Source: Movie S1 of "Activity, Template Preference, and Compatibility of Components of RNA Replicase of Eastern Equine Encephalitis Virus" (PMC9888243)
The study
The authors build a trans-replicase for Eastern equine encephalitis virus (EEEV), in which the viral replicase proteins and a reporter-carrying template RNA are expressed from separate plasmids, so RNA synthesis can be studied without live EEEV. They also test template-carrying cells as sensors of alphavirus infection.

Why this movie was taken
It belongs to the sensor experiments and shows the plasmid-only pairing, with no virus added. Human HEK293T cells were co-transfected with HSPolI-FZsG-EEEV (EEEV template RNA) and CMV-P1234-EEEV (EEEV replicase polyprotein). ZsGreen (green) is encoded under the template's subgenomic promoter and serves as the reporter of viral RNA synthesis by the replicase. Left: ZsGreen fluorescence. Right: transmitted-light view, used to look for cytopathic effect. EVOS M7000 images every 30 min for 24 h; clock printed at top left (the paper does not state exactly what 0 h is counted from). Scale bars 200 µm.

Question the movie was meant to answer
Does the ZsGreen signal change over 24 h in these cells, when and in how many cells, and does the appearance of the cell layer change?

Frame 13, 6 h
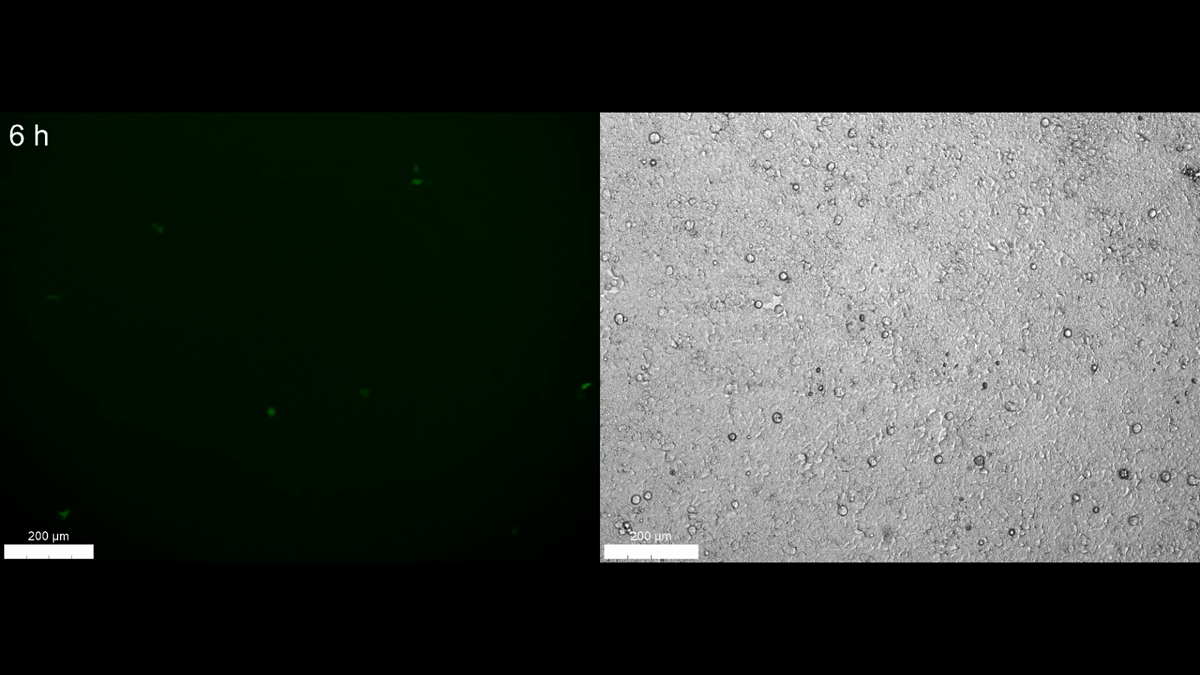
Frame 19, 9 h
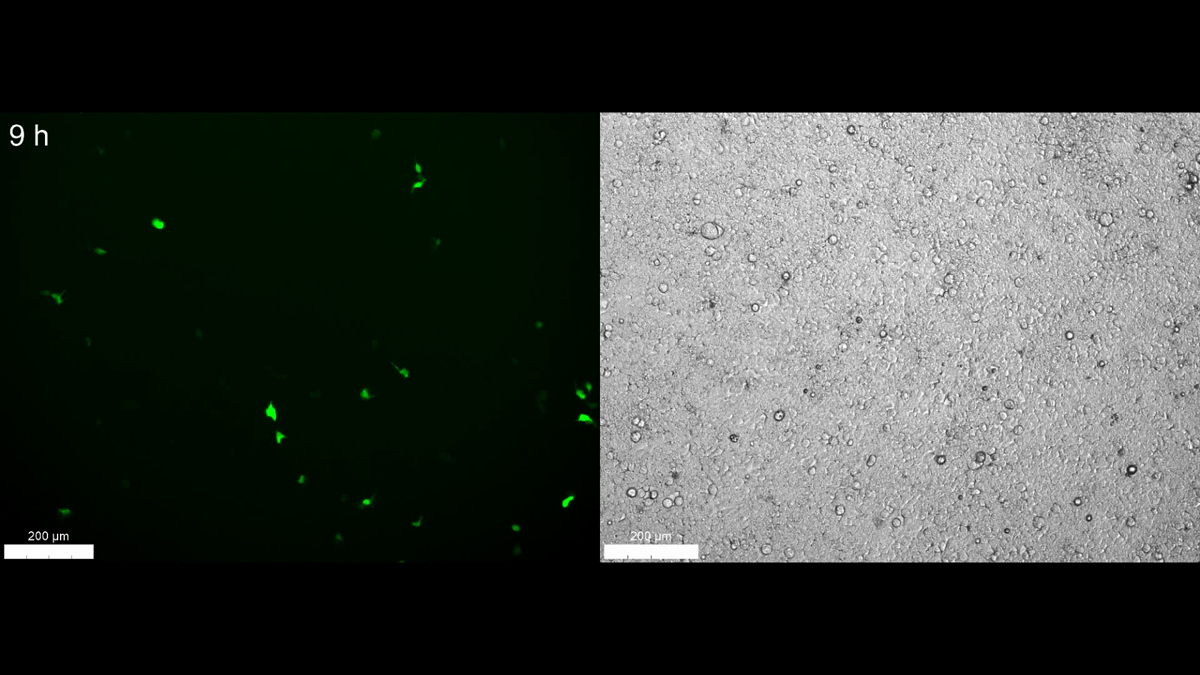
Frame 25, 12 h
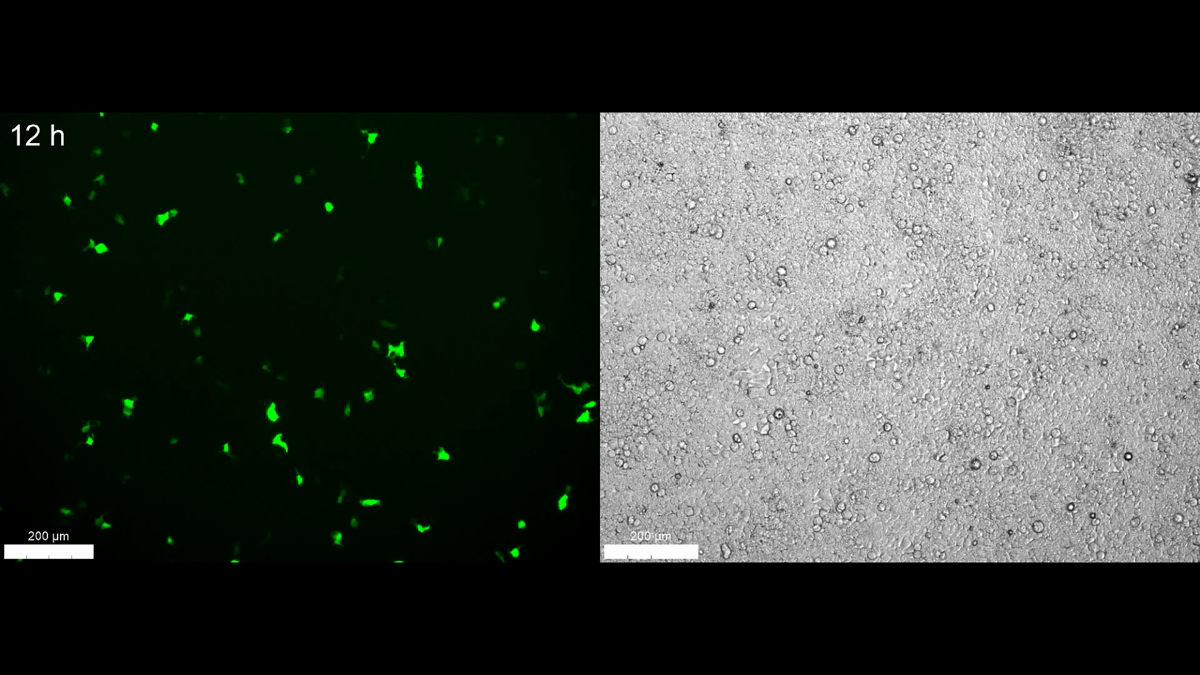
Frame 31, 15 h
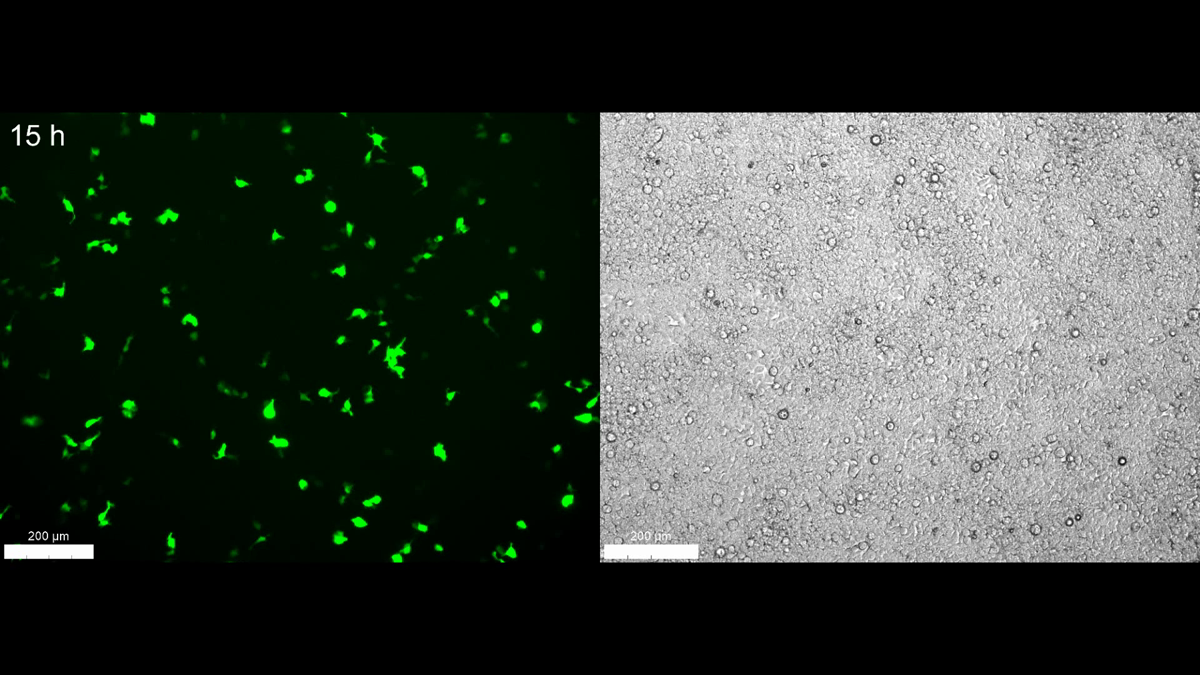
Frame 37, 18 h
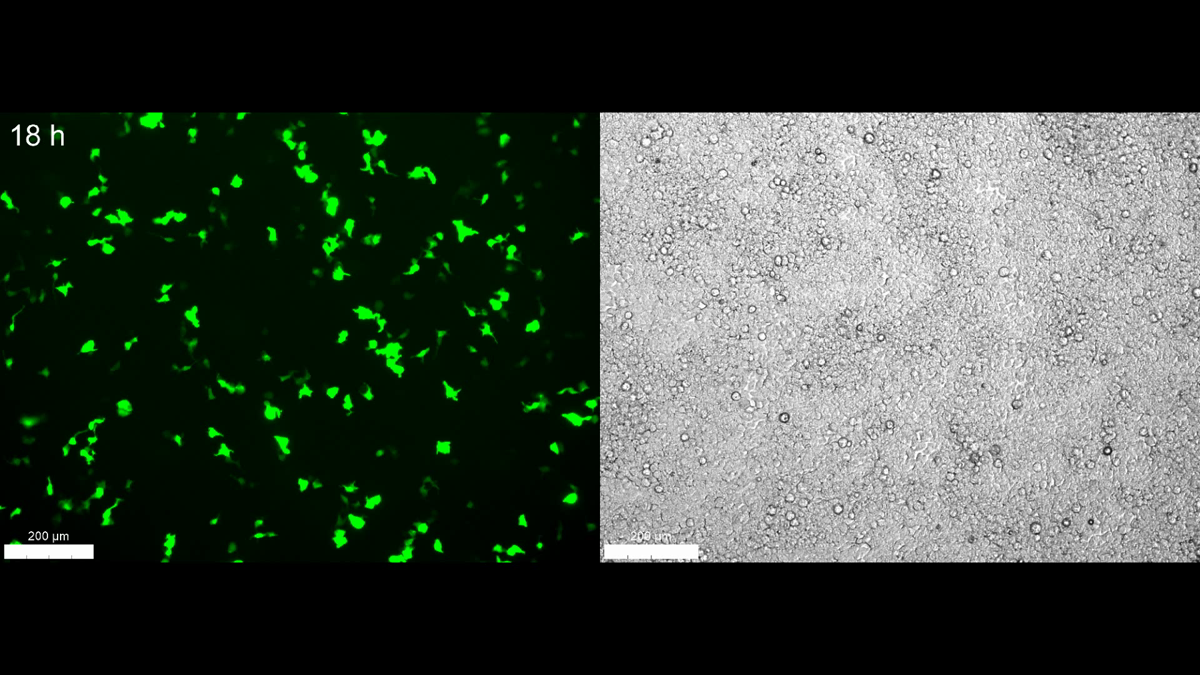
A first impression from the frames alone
HEK293T cells are recruited at a roughly constant rate for about 15 h, as if each waits for a gate such as its next mitosis. Seen: counts in the notes rise from about 25-30 at 9 h to 250-300 at 24 h, close to a straight line at very roughly 15-20 new positives per hour, after a slower start from 4-4.5 h. The rate does not grow with the number already on, so positives do not seem to create positives. Onset is nevertheless very broad for cells presumably transfected together. Inference: a slow, cell-by-cell gate could explain this. Nuclear envelope breakdown helps plasmid enter the nucleus in dividing cells (established), so an asynchronous culture passing through one cell cycle would switch on steadily over about 20 h. Alternatives are slow release of plasmid complexes, a rare stochastic start to minus-strand synthesis, or delayed crossing of the detection threshold by low producers. Counts are approximate and merging hides cells after 18 h.

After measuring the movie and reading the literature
Cells light up about five hours after rounding
When cells are given two viral plasmids, new green cells keep appearing for most of a day, and a place where a cell lights up held a rounded, possibly dividing, cell about five hours earlier more often than chance predicts, hinting that division helps some cells start viral RNA copying.

First, the gaps. No DNA marker, division block or RNA delivery exists in these movies, so neither mitosis nor plasmid entry is shown. The recruitment rate is not strictly constant. What survives is a timing association in a minority of cells.

Human cells received one plasmid for a viral template RNA and one for the replicase; green requires both. Counts in Movie S1 rise almost straight, 26 at 9 h to 330 at 24 h, but corrected for hidden area the rate keeps climbing, and in S3 it clearly rises. New green cells do not cluster around older ones, and in S1 late starters brighten as fast as early ones. Cells begin at different times.

Breadth alone does not imply a division gate. In S2 and S4 the template plasmid was in place overnight before high-dose infection, and onset is also spread over 13 h or so. Viral start-up can scatter cells by itself.

The division idea was tested in the transmitted-light panel. Nearby onsets were merged into single events, and rounded cells at each future onset site were compared with the same sites given shuffled times. In S1, 70 of 202 events had a rounded cell 4.5-5.5 h earlier against 44 expected; earlier and later windows from 0-4 h and 7.5-10 h show no excess, while 6-7 h keeps a smaller one. The result holds at three detector settings and vanishes when S1 onsets are read on S3 images or the reverse. With window and shift fixed from S1, S3, the CHIKV cotransfection, gives 62 of 156 against 47 (p 0.004). S3 is the weaker case: alignment was not verified, one held-out half was not significant, and synchronous neighbours were not in excess. In S1 they were, 32 pairs against 18.7, as sister cells would produce, though some look like one branched cell. S2 and S4 show nothing (22 of 85 and 25 of 122), which fits plasmid entry being finished, but they share one transmitted-light sequence and are poor controls.

After allowing for chance, about 15% of events carry detectable rounding. Sampling makes this an underestimate, yet the claim stays at 'a share of cells'.

The source paper reports only numerous green cells and 18 h endpoints. Division-dependent expression of lipofected plasmid is established in HeLa and U2OS. This is a likely new case of that rule, for an RNA-replication reporter, with about 5 h lag. DNA-marked imaging with RNA delivery as a bypass would decide it.

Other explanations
1. Slow or stochastic establishment of RNA synthesis, no gate. FOR: S4 onsets 10-90% over 9-21.75 h and S2 over 5.5-18.9 h though template plasmid had overnight to enter (Methods); most events show no detectable rounding excess. AGAINST as sole cause: predicts no rounding at a fixed lag in S1 and S3. Contributes; 0.25 as main cause with rounding incidental.
2. Threshold crossing by low producers. FOR: early slopes 1.8-76.6 units/h (5th-95th); median onset shifts 16 to 18.5 h with threshold; in S3 late cells rise a little more slowly (rho -0.16, p 0.02) and S2 also (rho -0.28, p 0.002). AGAINST: no slope change in S1. Contributes; 0.1.
3. Division-linked but not nuclear entry: post-mitotic G1 state favours replication, or the cells become easier to detect. Same lag; not separable. About 0.25 within the division-linked share. S2 and S4 being negative favours entry only weakly, because infection may also stop division.
4. Rounding is transfection stress or re-attachment, not mitosis. Not excluded; fixed lag and pairs in S1 speak against it; 0.1.
5. Spread from positive cells. Falling per-capita rate, no clustering in S1; S3 and S4 ranks 0.467 (about 1.5 and 1.3 s.e. below 0.5) are not significant; below 0.03.
6. Straightness from merging: true in part, does not explain breadth.

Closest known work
PMC8776997 (opened): nearest. Lipofected plasmid RFP appears only after mitosis in HeLa (594 of 594 expressing cells, median 150 min after chromosome segregation) and U2OS (107 cells), usually similar in both daughters, suppressed by nocodazole. Same: division-like event precedes expression. Left as new: the same kind of timing, weaker, for a reporter that needs viral RNA synthesis in HEK293T, at about 5 h from rounding. It had a DNA marker and a block; this movie has neither.
PMC4786200 (opened, passages): CHIKV trans-replicase bulk Gluc in BSR, high at 8 h, near plateau at 16-18 h; no single-cell onset in those passages.
PMC8100109 (opened, passages): single-cell poliovirus time-lapse modelling with lag and slope variability; fits rival 1.
PMC5775383 (opened, passages): heterogeneous GFP kinetics after lipofection; names cell-cycle distribution as one source.
PMC5671993 (not opened, abstract): HSV-1 onset varies by more than 3 h.

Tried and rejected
Strictly constant rate: rejected. Spatial spread: not found. Late onset as slow rising: not in S1, weakly present in S2 and S3. Breadth as evidence for a gate: rejected by S2 and S4. Sister-pair test: S1 only; S2 6 against 3.9 (p 0.19), S3 15 against 10.8 (p 0.11), S4 2 against 5.0 (p 0.98). Some S1 'pairs' look like one cell with processes. Panel alignment by correlation: worked for S1 only (z 7.1, scale 1.0, shift 1,-2). Shift searches in S2-S4 gave maxima z 3.6-3.8 among hundreds of tests, not used as evidence. The first S3 lag profile at zero shift reached only z 1.8 at 5 h frame by frame; the pooled window is the significant one. The 4.5-5.5 h window was chosen in S1, so S1 p values there are optimistic; S3 is the independent check. S1 at 0-1 h had fewer rounded cells than chance (33 of 210 against 47), not explained.

